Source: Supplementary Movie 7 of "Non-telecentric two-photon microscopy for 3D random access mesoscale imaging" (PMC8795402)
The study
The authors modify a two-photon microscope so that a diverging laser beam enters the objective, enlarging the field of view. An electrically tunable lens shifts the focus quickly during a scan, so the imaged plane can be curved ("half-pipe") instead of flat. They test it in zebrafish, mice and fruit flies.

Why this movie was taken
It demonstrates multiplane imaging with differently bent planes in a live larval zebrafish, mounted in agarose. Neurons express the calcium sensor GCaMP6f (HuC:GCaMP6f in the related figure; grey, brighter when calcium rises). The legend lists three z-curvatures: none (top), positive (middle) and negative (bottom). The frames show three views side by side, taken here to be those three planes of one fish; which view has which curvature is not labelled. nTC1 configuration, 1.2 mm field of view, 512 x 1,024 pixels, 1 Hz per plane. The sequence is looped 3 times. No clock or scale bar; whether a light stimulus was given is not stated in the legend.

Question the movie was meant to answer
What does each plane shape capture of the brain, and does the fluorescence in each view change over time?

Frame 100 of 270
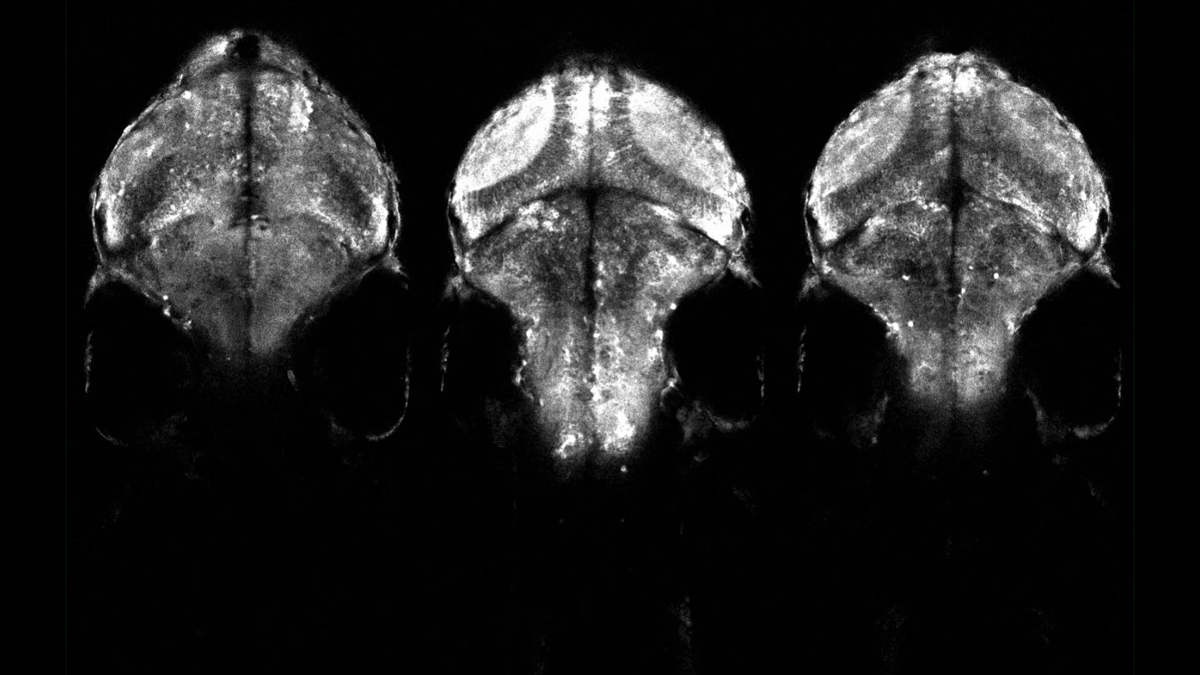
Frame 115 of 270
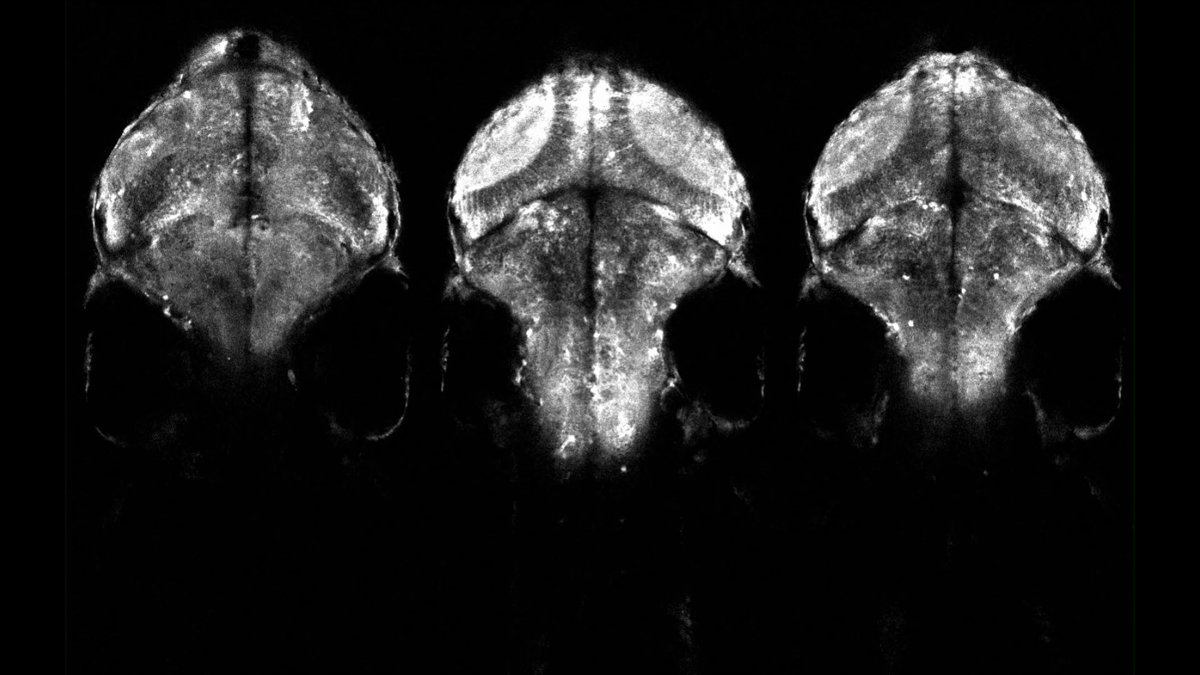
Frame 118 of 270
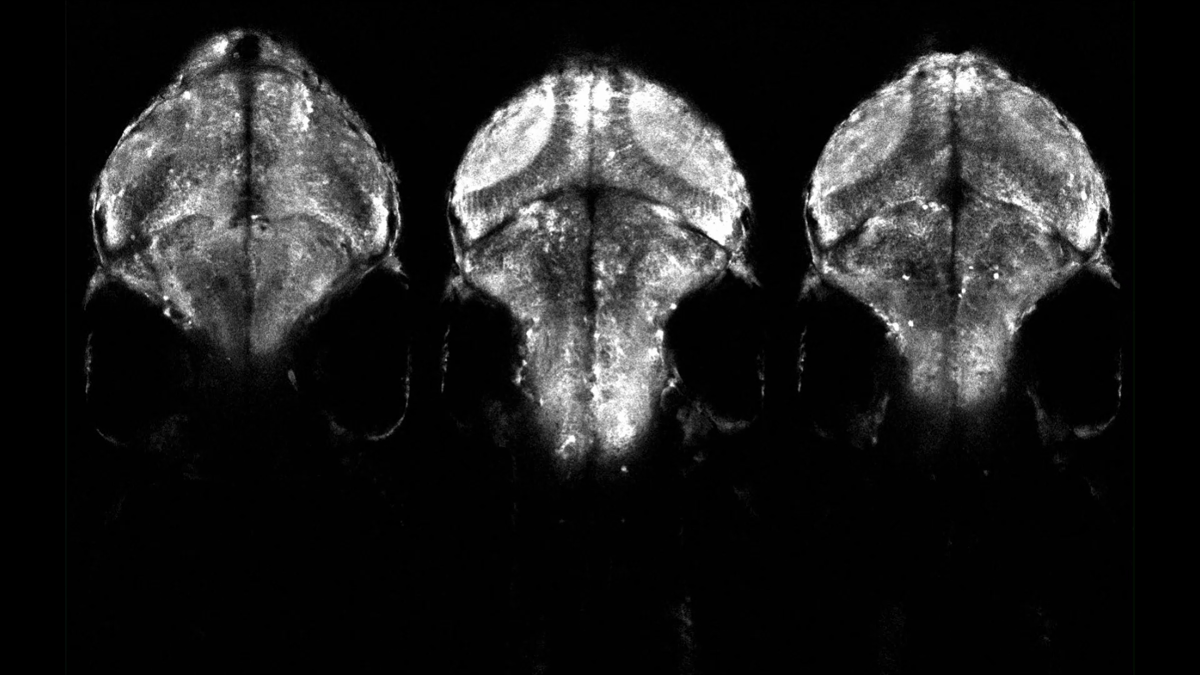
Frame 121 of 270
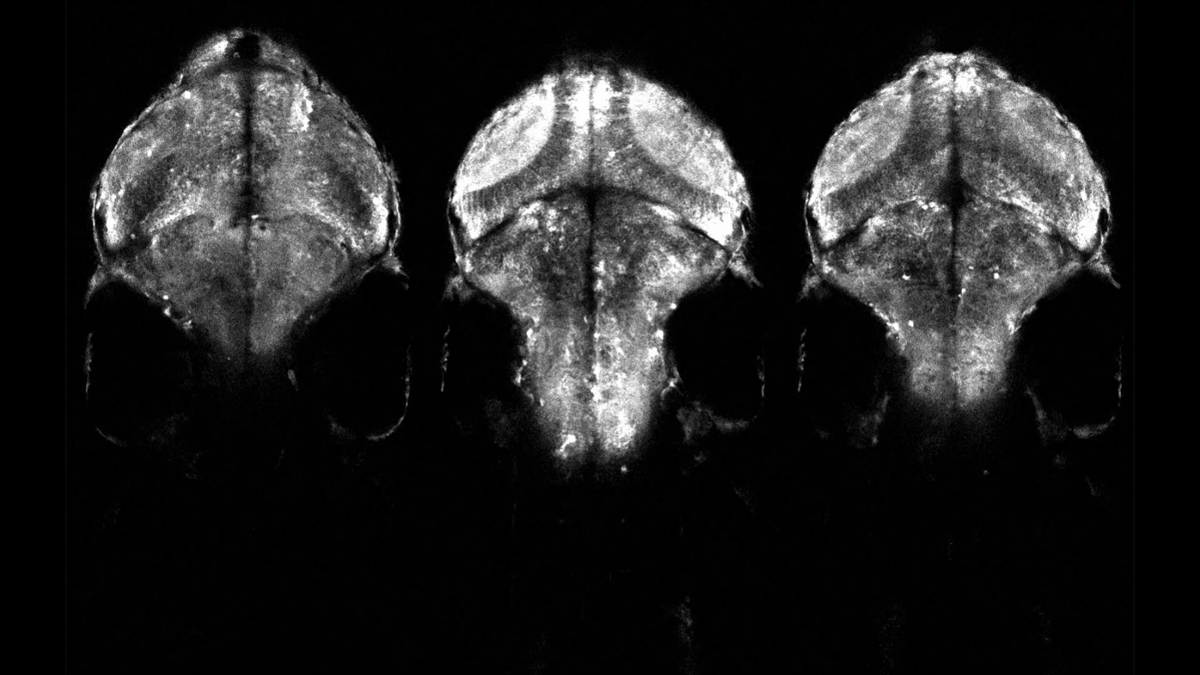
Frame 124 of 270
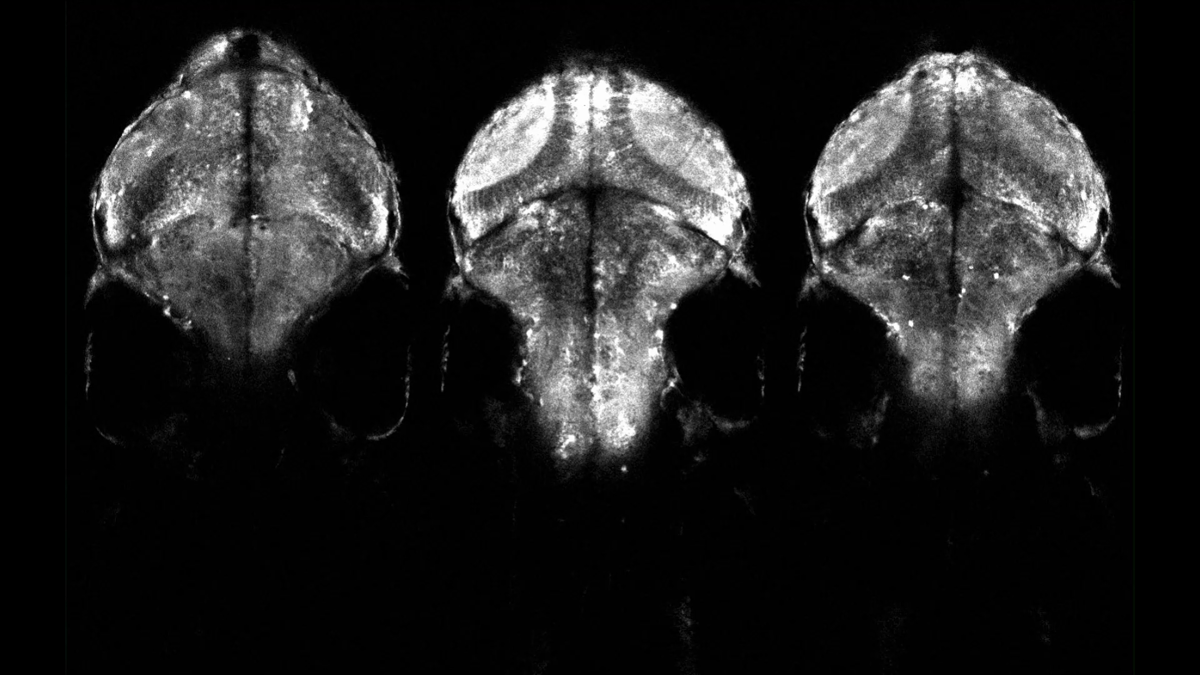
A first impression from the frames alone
Crossed pair of cerebellar and midline hindbrain populations that rise, persist and fall together. The frames show the cerebellar group and the opposite midline cells brightening around 97 to 100, staying bright through the first hindbrain burst and dimming together at 124. The notes treat them as two populations, but their shared time course across the midline suggests one crossed circuit with persistent activity. About eight scans (some 24 s if planes take turns) is too long for GCaMP6f decay alone. Slow, lateralised hindbrain and cerebellar states are known in larval zebrafish from other work. Whether this is one of them, or tied to eye position, is inference.

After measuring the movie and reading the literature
Crossed hindbrain cell groups: real, not synchronous
In one young zebrafish, a cell group at the front left of the hindbrain and a few cells just right of the midline both brighten at the start and several dim later, but in between they part company, so the movie does not show one crossed circuit holding its activity; slow one-sided activity of this general kind is already known.

Two tests that would settle cell identity and cause, an atlas match and eye or tail tracking, cannot be run on this movie. The test of shared timing can be run, and it came out against the finding.

Larval zebrafish carry slow, one-sided activity in the front of the hindbrain tied to gaze and turning. The first reader saw a front-left cerebellar group and opposite midline cells rise, persist and fall as one crossed unit.

The signals are real. There are 19 distinct scans, copied three times. Stable tissue varies by 1.7 grey levels, against roughly 75-120 for the chosen cells. Sideways drift is at most about 0.3 pixel, and similar traces appear in the other two planes.

They share a start: 8 of 8 front spots and 5 of 5 midline spots brighten by frame 100. From 121 to 127, 6 of 8 and 5 of 5 dim. Between those points they part. At frame 106 all 8 front spots keep at least 0.69 of their rise, while 3 of 5 midline spots, including the two best picks, lose more than half; the other two midline spots do not. The midline mean then peaks at 118-121 as the front mean declines. Only 1 of 40 cross pairs correlates above 0.5, and 30 of 40 are negative in frames 100-121. Spots within each group correlate at about 0.5, so the measure can detect shared activity. Group means do correlate at 0.52, and at 0.83 late in the movie, but the first rests on the opening scan (0.26 without it) and the second is not seen spot by spot.

Identity is inference. The midline cells may be part of the hindbrain oscillator, which lies beside the midline and alternates with a period of about 20 s (PMC5608914). Their peaks fit roughly, but left-right opposition is weak after the first scan and fewer than three cycles were filmed. That paper and PMC8260785 also map opposite-direction gaze cells in rhombomere 1 beneath the cerebellum, and PMC4841782 reports weak cerebellar signals of flipped laterality. A crossed arrangement is therefore already published. A response to the start of recording or to light remains possible for the front group, because 4 of 5 tectal sites follow it, although one falls instead.

The source paper shows only a map of a comparable scan in Fig. S4 and names no such groups. Figures 7 and S5 show other experiments. No other opened movie is comparable. Little that is new remains.

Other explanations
1. One crossed circuit with persistent activity (first reader). For: 13 of 13 spots rise by 100; 11 of 13 lose more than 10 levels from 121 to 127; group r 0.83 in 124-148. Against: 1 of 40 pairs above 0.5; 30 of 40 negative in 100-121. A crossed gaze circuit with different timing per group is not excluded. About 0.1 as stated.
2. Start-of-recording, laser or light response. For: the rise is at the first scans; front-group-like traces in tectal neuropil at 4 of 5 sites (r 0.68-0.78). Against: the fifth tectal site falls from the start (r -0.14), mean z of about 300 active spots shows no general onset, and only 29 have their minimum in scan 1 while 41 have their maximum there. Stimulus status unknown. About 0.3 for the front group.
3. Depth or lateral drift: at most 0.3 px, non-monotonic traces (r with scan number -0.30 and 0.11), counterparts in other planes. Depth itself was not measured. About 0.05.
4. Swim-burst-linked: r with three burst sites -0.24 to 0.10 for the two main discs of each group. About 0.05.
5. Clipping: hand-picked discs average at most 214; single pixels may clip. About 0.02.

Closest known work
Nearest: PMC5608914 (opened, passages): rh2-3 stripes beside the midline tuned to ipsiversive gaze, plus two clusters in rh1 ventral to the cerebellum tuned to contraversive gaze; prolonged activity; left-right antiphase oscillation of about 20 s with eyes fixed. Same: slow one-sided paramedian activity; a front, opposite-side partner exists in the map. Differs: many registered fish with gaze; here one unregistered fish and diverging groups.
PMC4841782 (opened, passages): ARTR, and weak directional signals of flipped laterality in the cerebellum.
PMC8260785 (opened, passages): contraversive tonic cells in rh1 below the cerebellum, reversal from rh1 to rh2.
PMC6936144 and PMC11255392: not opened, abstracts only.
What is left as new: nothing established; at most an unregistered plateau in one fish.

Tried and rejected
One synchronous crossed unit (1 of 40 pairs above 0.5). A uniform midline dip: rejected, 3 of 5 spots only. A uniform front plateau and fall: 6 of 8 fall, one front spot peaks at 148. Drift and noise. Blended scans (pixel lag-1 autocorrelation 0.08). Burst coupling. General first-scan onset. Circular shifts of the group means do not exceed 0.52 (best 0.44), which favours the first reader but hinges on scan 1. Left-right alternation: weak after scan 1. Repeats elsewhere: none usable.

